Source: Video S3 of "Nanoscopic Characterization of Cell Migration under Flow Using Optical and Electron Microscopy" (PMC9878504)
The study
The authors grow a monolayer of Chinese hamster ovary (CHO) cells in a microfluidic channel as a stand-in for endothelium, flow KG1a cells (a human leukaemia line used as a model of blood stem/progenitor cells) over it, and image them by light and electron microscopy. CHO-E cells are transfected to express the human adhesion molecule E-selectin; CHO-K cells carry a mock plasmid and do not express it.

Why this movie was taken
It is the CHO-K condition, for comparison with CHO-E. Single-panel bright-field time-lapse, 20x objective, at a shear stress of 2 dyne cm-2. No fluorescent marker is described for this movie; the blue tint is not explained. In the assay, KG1a cells were perfused, left to settle for 60 s, then flow of buffer was resumed; whether the settling period is included here is not stated. Flow direction, frame interval and total duration are not given. Scale bar 100 µm.

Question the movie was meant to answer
How do KG1a cells behave under flow over a monolayer that lacks E-selectin?

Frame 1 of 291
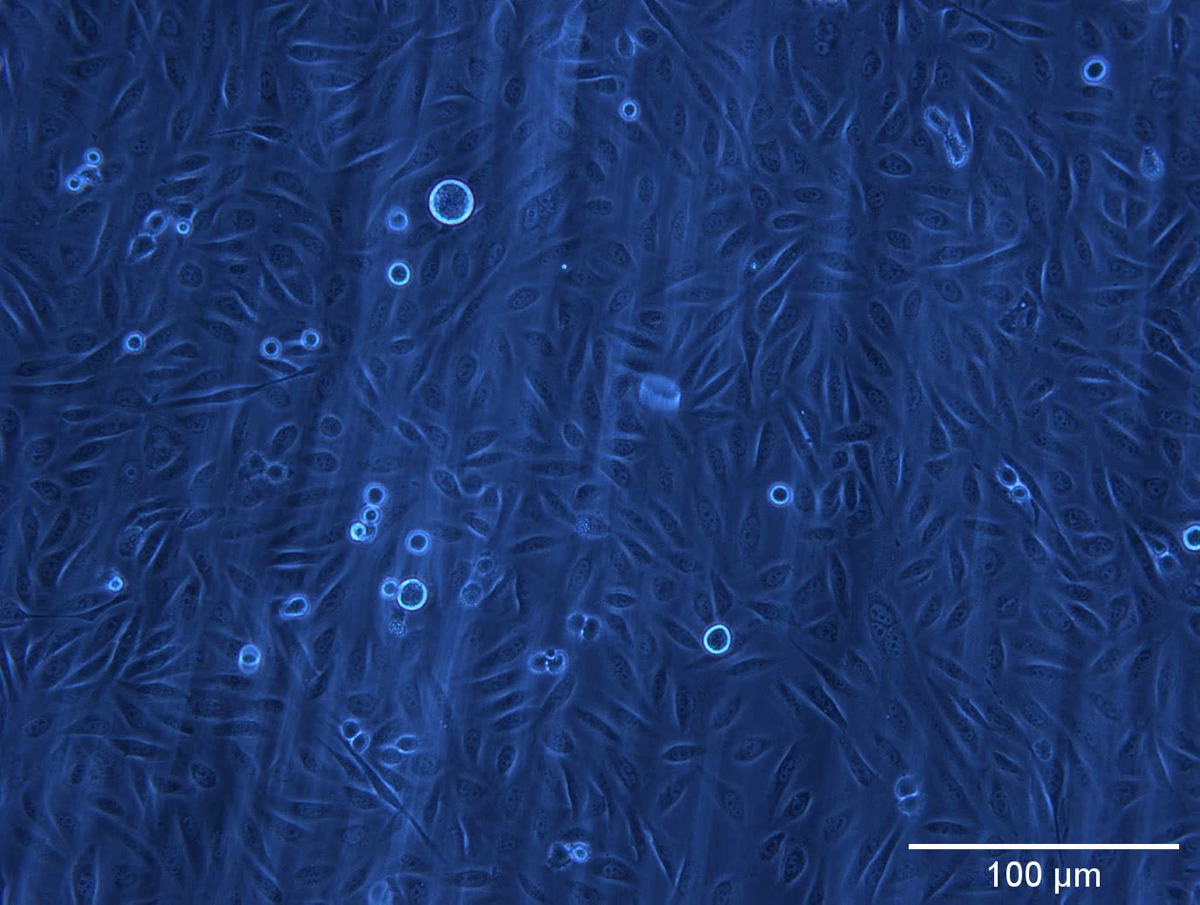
A confluent CHO-K monolayer stands in here for the vessel wall, with one key part missing: E-selectin. In blood vessels, inflamed or bone-marrow endothelium displays E-selectin, which binds sialylated, fucosylated glycans on passing blood stem cells and leukocytes. These bonds form and break within fractions of a second to seconds, so a cell pushed by flow is slowed into rolling, the first step of homing. KG1a cells carry such ligands, on CD44 and PSGL-1, and in related work their binding to surface E-selectin at 1 to 8 dyne cm⁻² needed calcium (PMC8280113). The movie tests whether they can still be held at 2 dyne cm⁻² when the wall offers no E-selectin to grip.

Flow already carries material over the whole field: dense parallel streaks cross it, probably suspended cells that move too fast to be resolved in one exposure. One smeared, ring-like body near the centre may also be travelling. The monolayer beneath looks intact, with spindle-shaped and polygonal CHO cells, many with visible nuclei and nucleoli, packed in locally aligned patches. Scattered above them are rounded, refractile cells. Some are probably KG1a cells, but CHO cells also round up when they divide or die, and the paired bodies could be daughter cells, so shape alone cannot assign them. A single frame cannot show which round cells are attached.

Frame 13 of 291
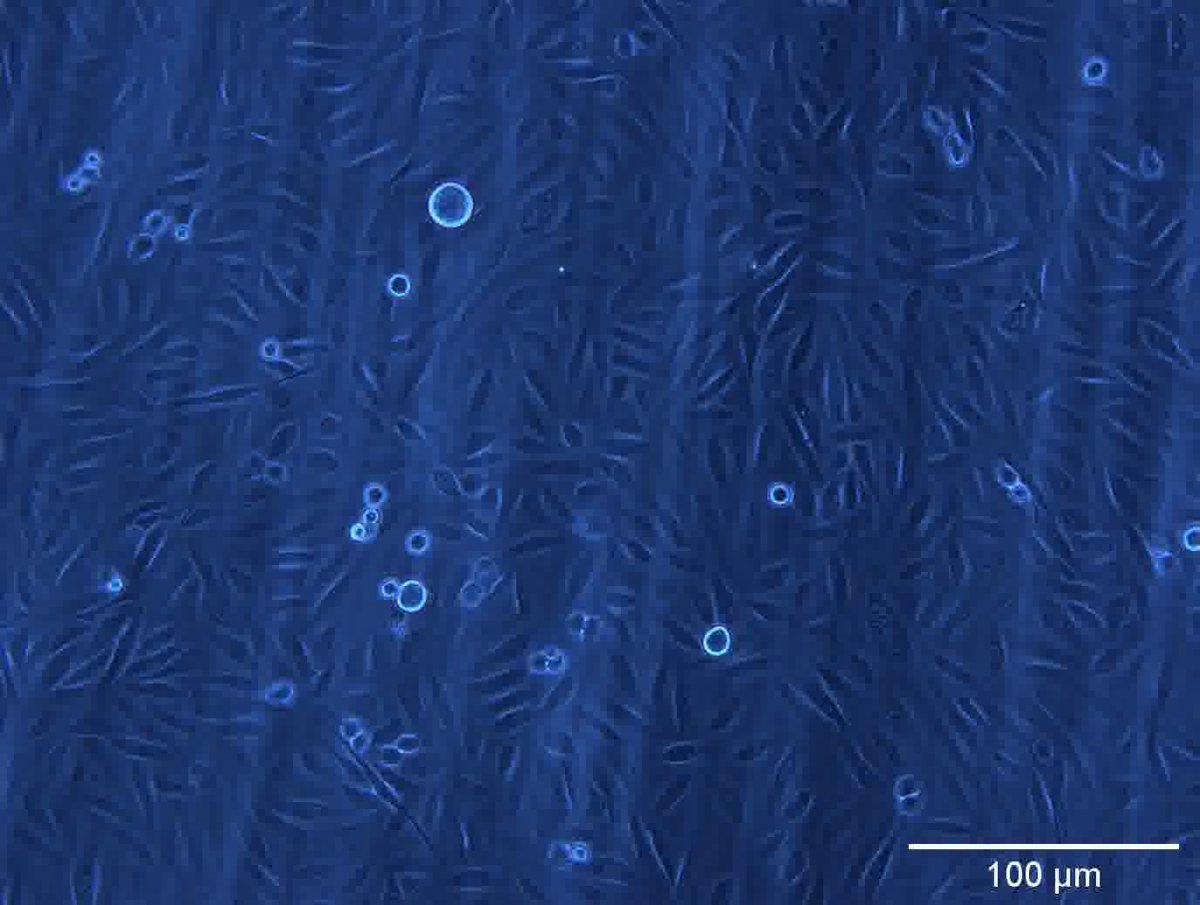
Flow is now sorting the round cells by how firmly they hold, while dense streaks show that many suspended cells are still passing. At least seven round bodies let go or leave: the smeared mid-field cell and the one just upstream of the slowly shifting cell beside the largest round cell vanish almost at once, and the others are gone by the end. One of these first slides about 10 µm off its partner within four frames. A round cell also edges in at the upstream margin from about frame 3, advances only a few micrometres and is gone by frame 13, so one arrival was slowed but not kept.

Other cells creep. The cell beside the largest one shifts about 4 µm, and another travels about 30 µm, both along the streaks, which suggests that flow runs that way. Creeping cells move less than a cell diameter per frame, whereas streaking cells blur within one exposure, so something retards them. Without E-selectin, that is probably weak, nonspecific contact or snagging on the uneven monolayer; rotation, the mark of true rolling, is not resolved.

Many round cells, including the cluster of three, barely move, and the largest slips only about 1 µm. Staying put shows attachment but not identity: they could be rounded CHO cells or nonspecifically stuck KG1a cells. The monolayer stays in place; its faded nuclei reflect video compression.

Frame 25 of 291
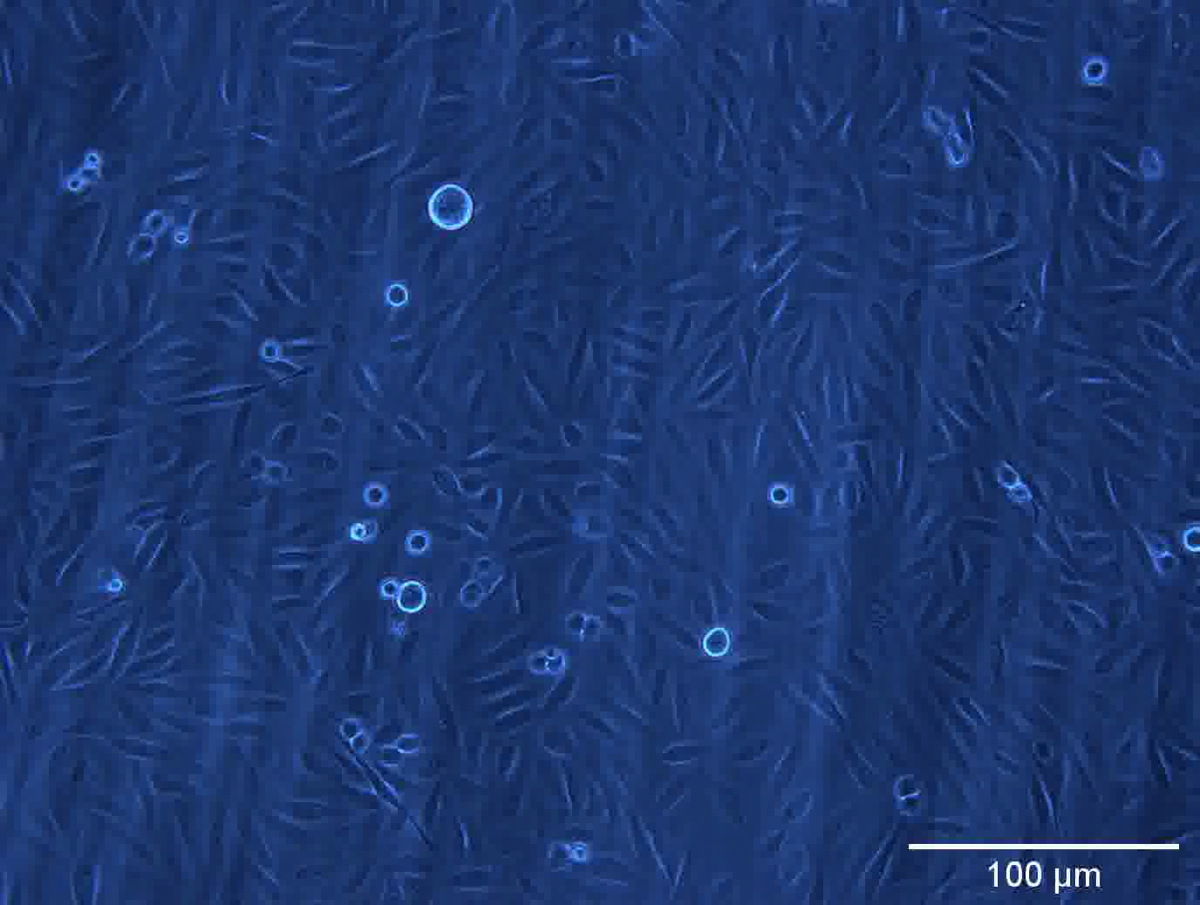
The flow keeps loosening the weakest contacts, but more slowly than before. The cell that had already travelled about 30 µm, now upstream of the paired cells low in the field, fades at its new site and is gone by frame 25, so its slowed travel ended in loss and not in adhesion. The middle cell of the cluster of three also goes, around frame 22, with no new body downstream. The faint outline beside the lowest member is not that cell lodged in a new place: it was already there in frame 1. Flow therefore probably carried the middle cell away from between two neighbours that kept their grip.

The cell beside the largest round cell creeps another 4 µm or so in the same direction, much as in the previous interval. Such slow, directional drift fits drag on a cell held by weak contacts that shift or renew, probably nonspecific. It could also be a loosening CHO cell, and rotation is still unresolved.

Most other round cells hold their positions over an intact monolayer while dense streaks of probably suspended cells continue. This shear therefore does not clear them, but their persistence alone does not show that KG1a cells can adhere without E-selectin.

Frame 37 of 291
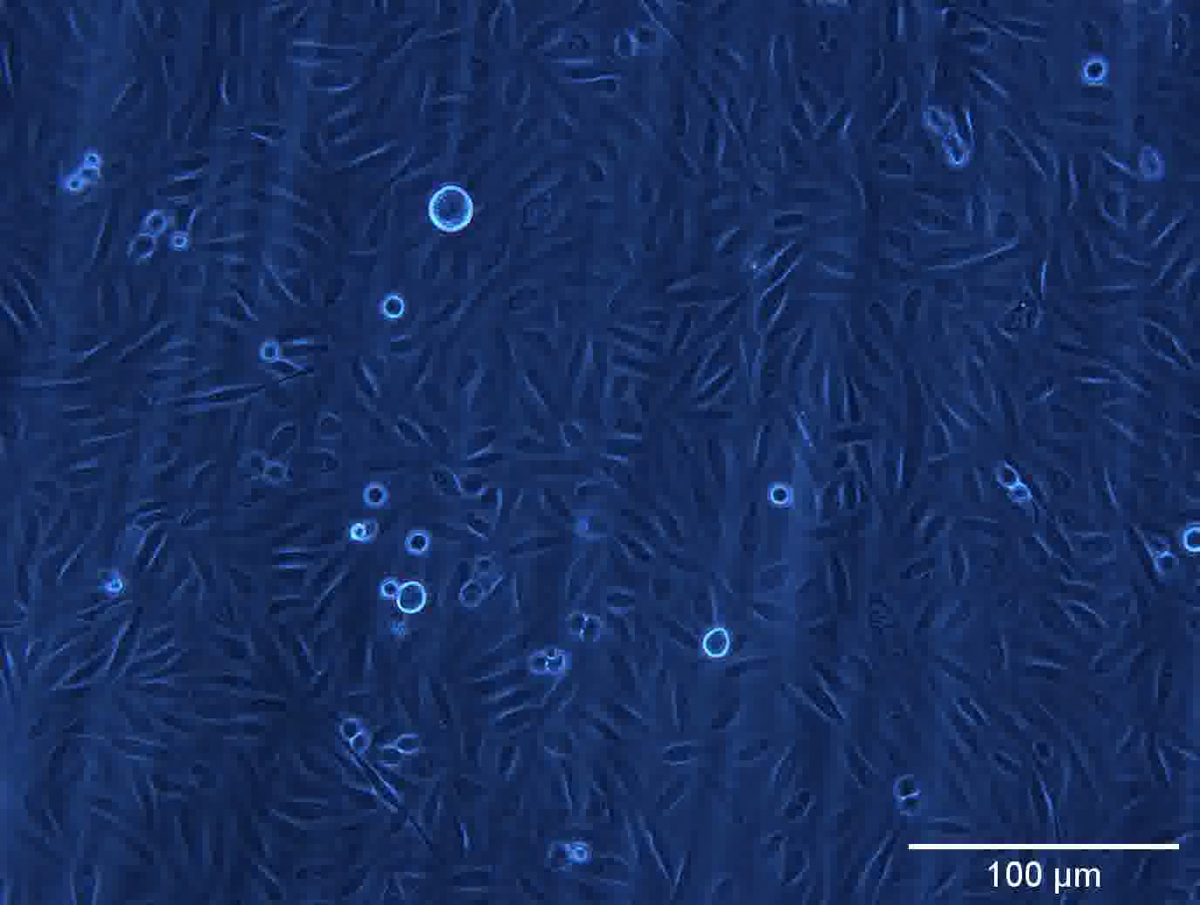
Flow strips no clear round cell from the monolayer in this interval, so those that remain are mostly held well enough to resist 2 dyne cm⁻² for now.

The cell beside the largest round cell still yields, creeping about 4.5 µm downstream in small steps that lengthen toward the end, slightly more than in each earlier interval. A cell of this size floating free near the wall at this shear should travel hundreds of micrometres per second, probably far more than this cell covers between frames. Weak contacts or tethers that give way and re-form are a plausible brake. Creep alone is not evidence for selectin, and rotation remains unresolved. A small cell beside the upstream pair also shifts about 2 µm the same way, so the slow drift is not unique to one cell.

The space left by the middle member of the cluster of three stays empty, and the two bodies at its lower end are the close pair that was there from the start, which supports washing away over lodging. Dense streaks show that suspended cells are probably still passing, yet none settles into a sharp, slow body. The monolayer remains intact.

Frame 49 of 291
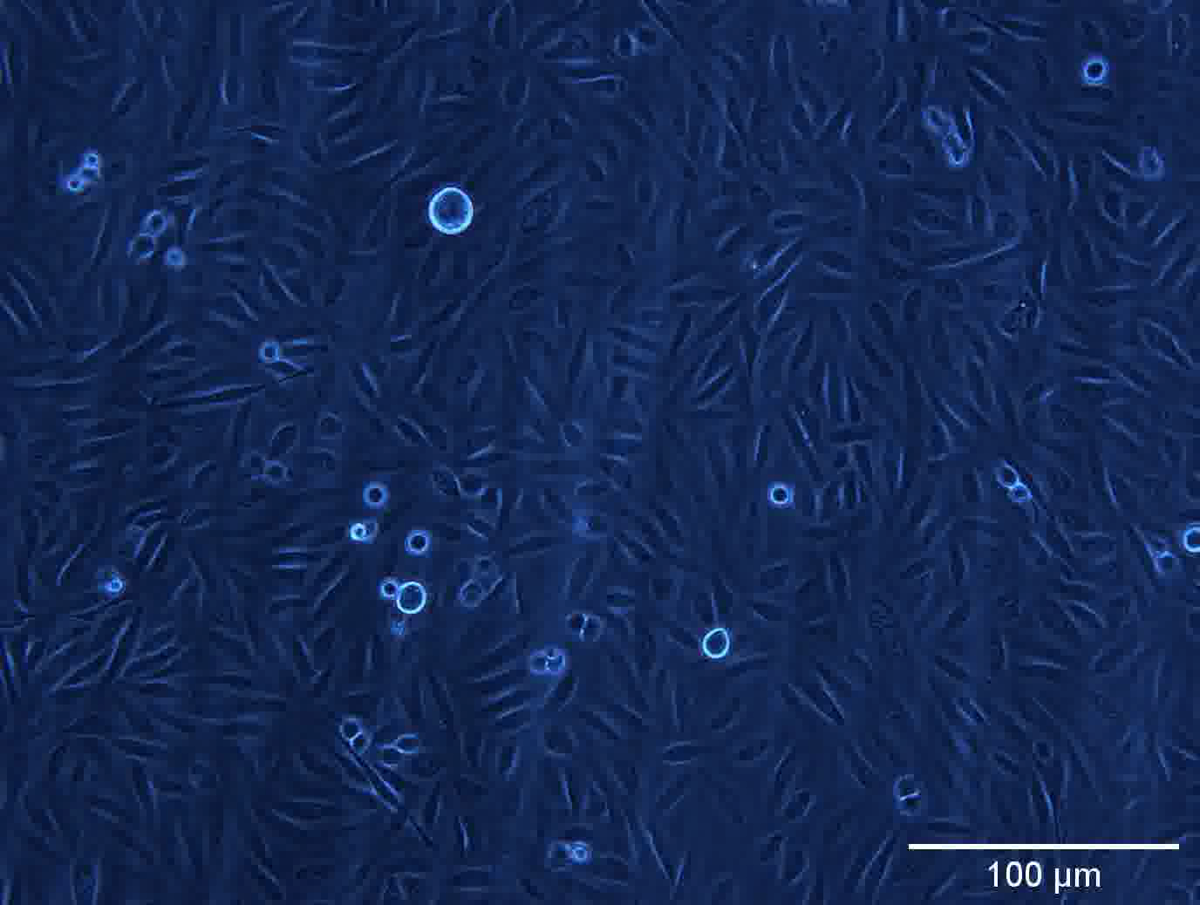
The cell creeping beside the largest round cell finally loses its hold, so its contacts were a brake rather than a stable anchor. It moves about 8 µm downstream over the first eight frames, well over twice its earlier pace, smears about 10 µm along the flow in the next frame and is gone one frame later with no new round cell downstream. Flow probably carried it out of the field, at a speed far above its creep. Losing its last few contacts would put the full drag on those left, which could explain both the speeding up and the abrupt release.

The small cell beside the upstream pair also speeds up, moving about 6 µm compared with 2 µm before, yet it remains attached. Two cells speeding up together could reflect a slight rise in shear, but separate weakening of their contacts would look the same.

Most other round cells hold on, and the monolayer stays intact. The streaks of probably suspended cells lose contrast and the field darkens, as if the cloud of perfused cells were beginning to wash out, although a change of illumination would also darken it. Creep ending in detachment fits weak, nonspecific adhesion, though the cells' identity and rotation remain unresolved.

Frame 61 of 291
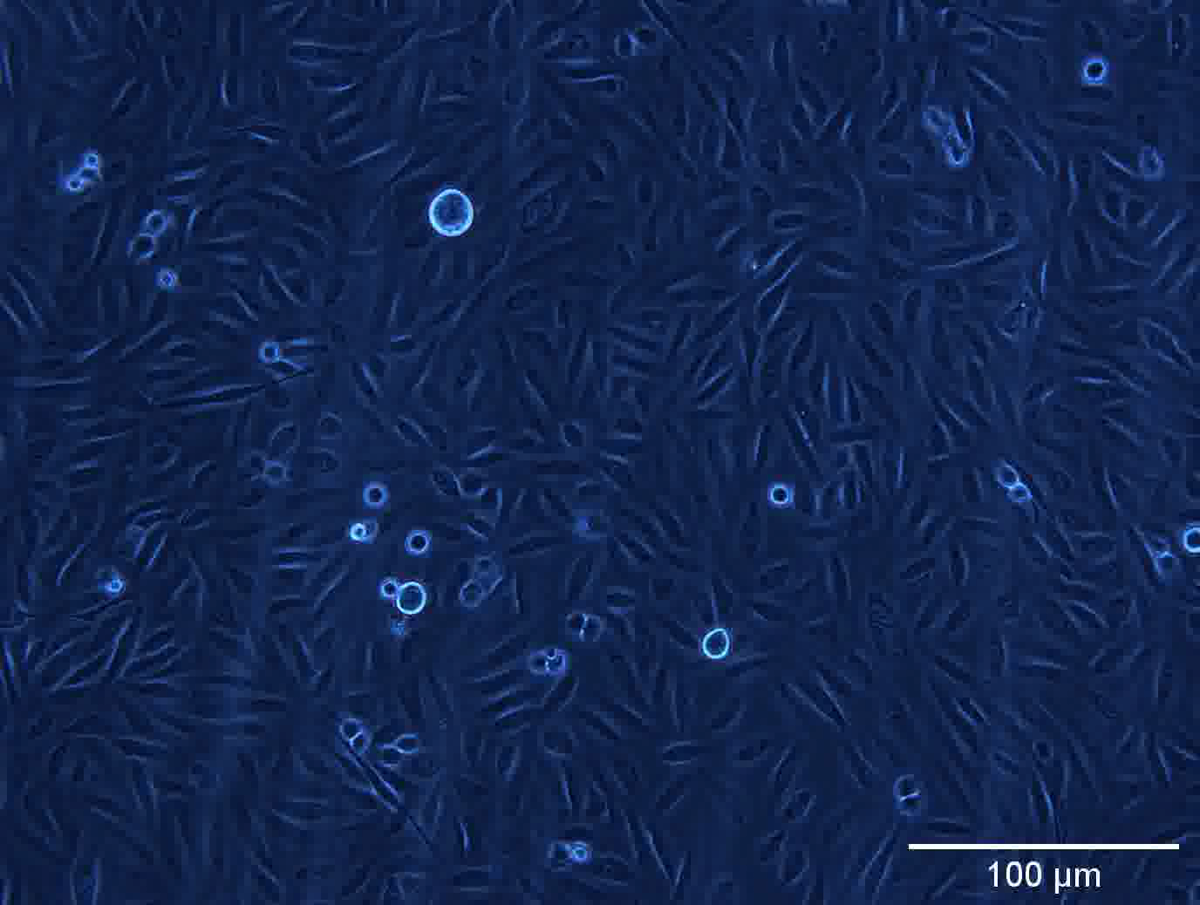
One weakly held cell is now giving way to flow while the rest keep their grip. The small cell beside the upstream pair creeps about 8 to 9 µm, roughly its own diameter, compared with 2 and then 6 µm in the earlier intervals. It moves in uneven small steps, in the same direction as the cell already lost. Contacts probably break and re-form under drag, with fewer holding each time. The lost cell also sped up before release, but this one is still attached.

The neighbouring pair and most other round cells stay essentially fixed. That makes local weakening a reasonable explanation, although firmly stuck cells would not reveal a slight rise in shear. At about 8 µm the creeping body is small for a KG1a cell, so a dying CHO cell or fragment is possible. Rotation is unresolved.

No new cell visibly arrests, although dozens of streaks still cross the field at frame 61 and are probably suspended cells. Passage without arrest is what a wall without E-selectin should give, but the height of these cells above the monolayer is unknown, so not all of them had a chance to touch it.

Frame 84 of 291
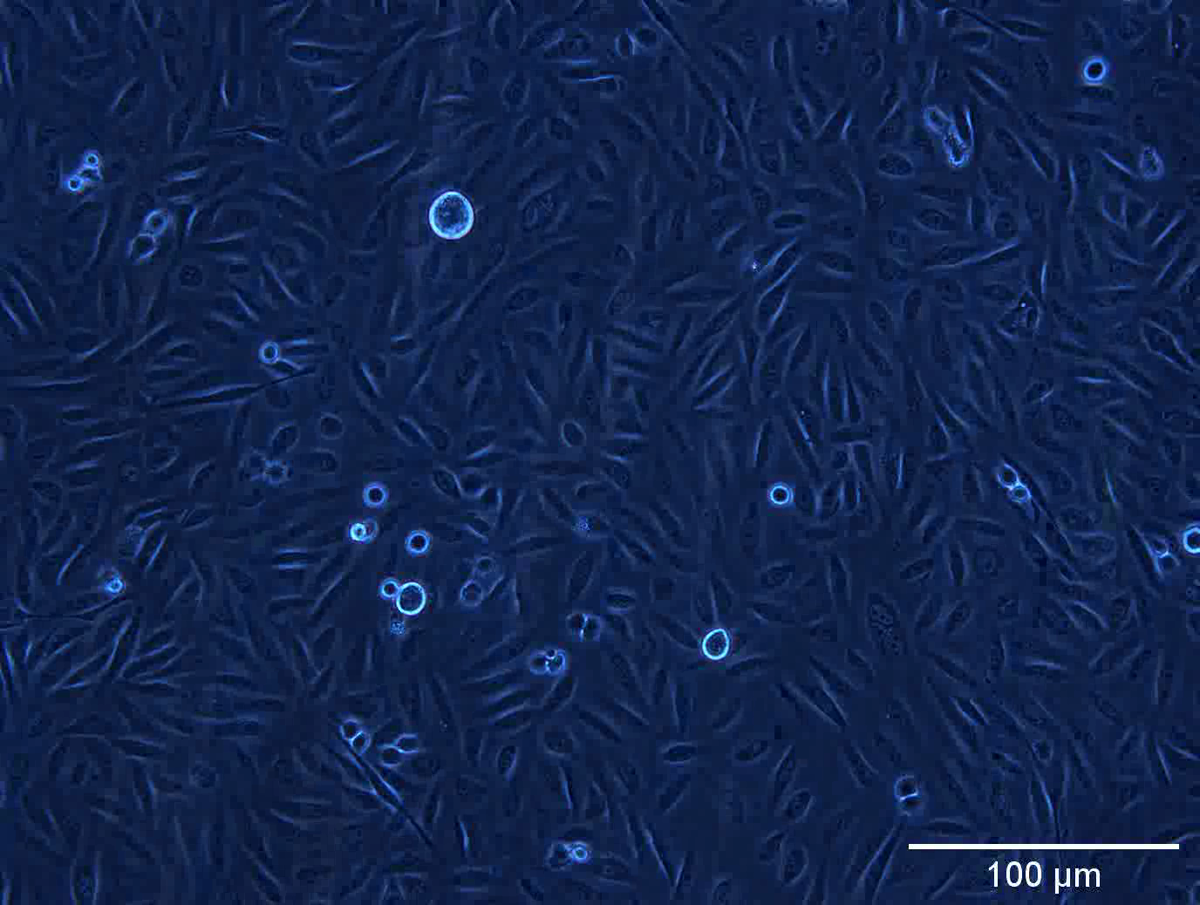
The small cell that was creeping beside the upstream pair has now lost its remaining hold. It smears downstream and is gone within three frames, and no new round body appears downstream, so flow probably carried it out of the field. This is the second time that accelerating creep has ended in abrupt release. The repeat fits a few weak contacts failing in turn, each loss putting more drag on those left, rather than bonds that sustain steady rolling. It does not show that the contacts were KG1a adhesion, since this small body could still be a dying CHO cell or a fragment.

For the rest of the interval no other clear detachment occurs. The pair it left behind, what remains of the cluster of three and the scattered round cells keep their places over an intact monolayer. The largest round cell slips about 1 µm downstream, as steadily as before. Dozens of streaks still cross the field at frame 73, probably suspended cells, yet none is caught. That argues against efficient capture without E-selectin, although how many of them ran close enough to touch the monolayer is unknown.

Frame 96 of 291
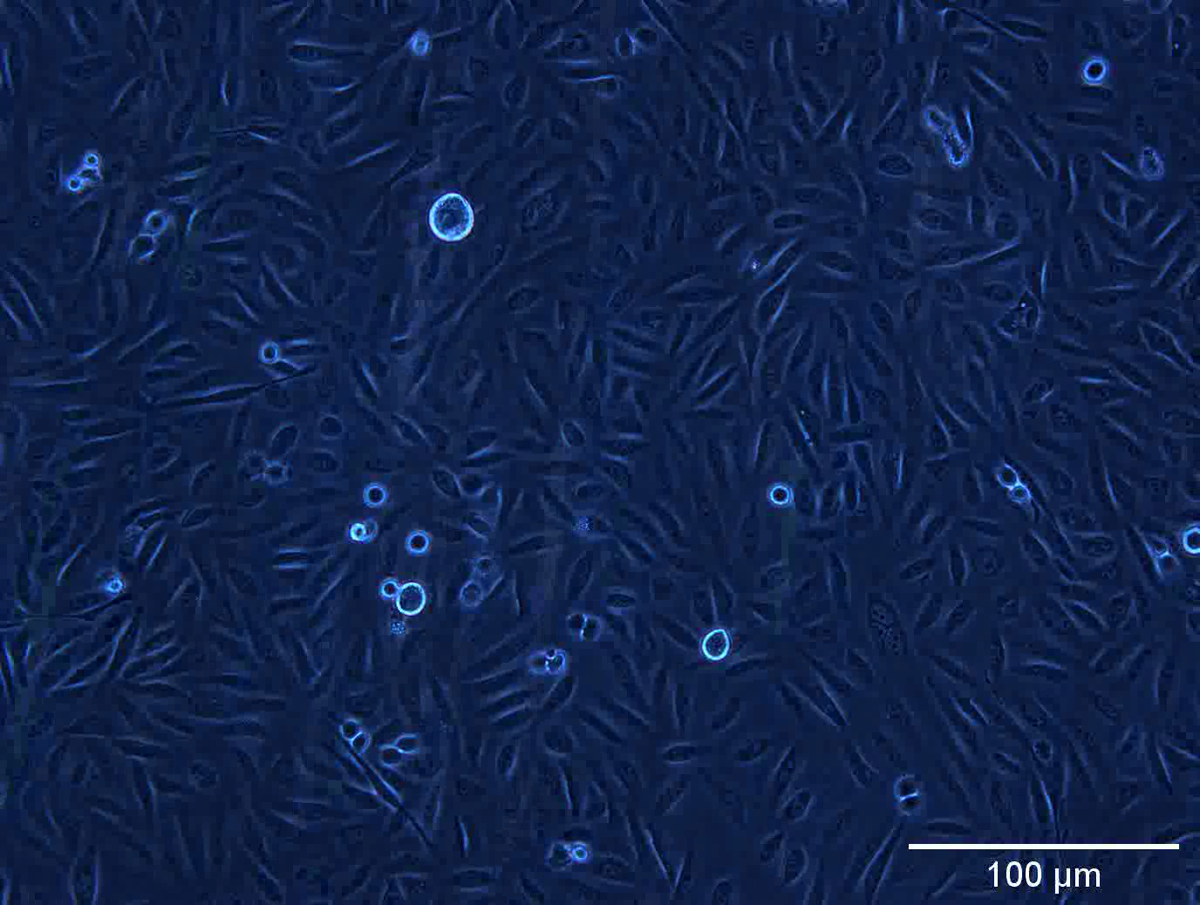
A slowed cell now enters from upstream and travels over the monolayer instead of streaking past. It reaches the field edge around frame 90, then advances about 15 µm downstream by frame 96. Its steps are uneven, roughly 3, 9 and 4 µm per two frames. It stays compact and sharp, while about 30 broad streaks, clearest at frame 85, probably mark freely carried cells that cover on the order of 100 µm in one exposure, so something brakes it against the wall. Without E-selectin, brief nonspecific contacts that catch and slip are the likely brake, although this slow, jerky travel could be mistaken for rolling; rotation is unresolved. The cell slowed outside the field, so it may be a passing KG1a cell that was snagged or a CHO cell that loosened upstream.

One slowed entrant against dozens of streaks in a single frame suggests that such contacts are rare here. The largest round cell slips perhaps another 1 µm downstream, while the other round cells and the monolayer hold.

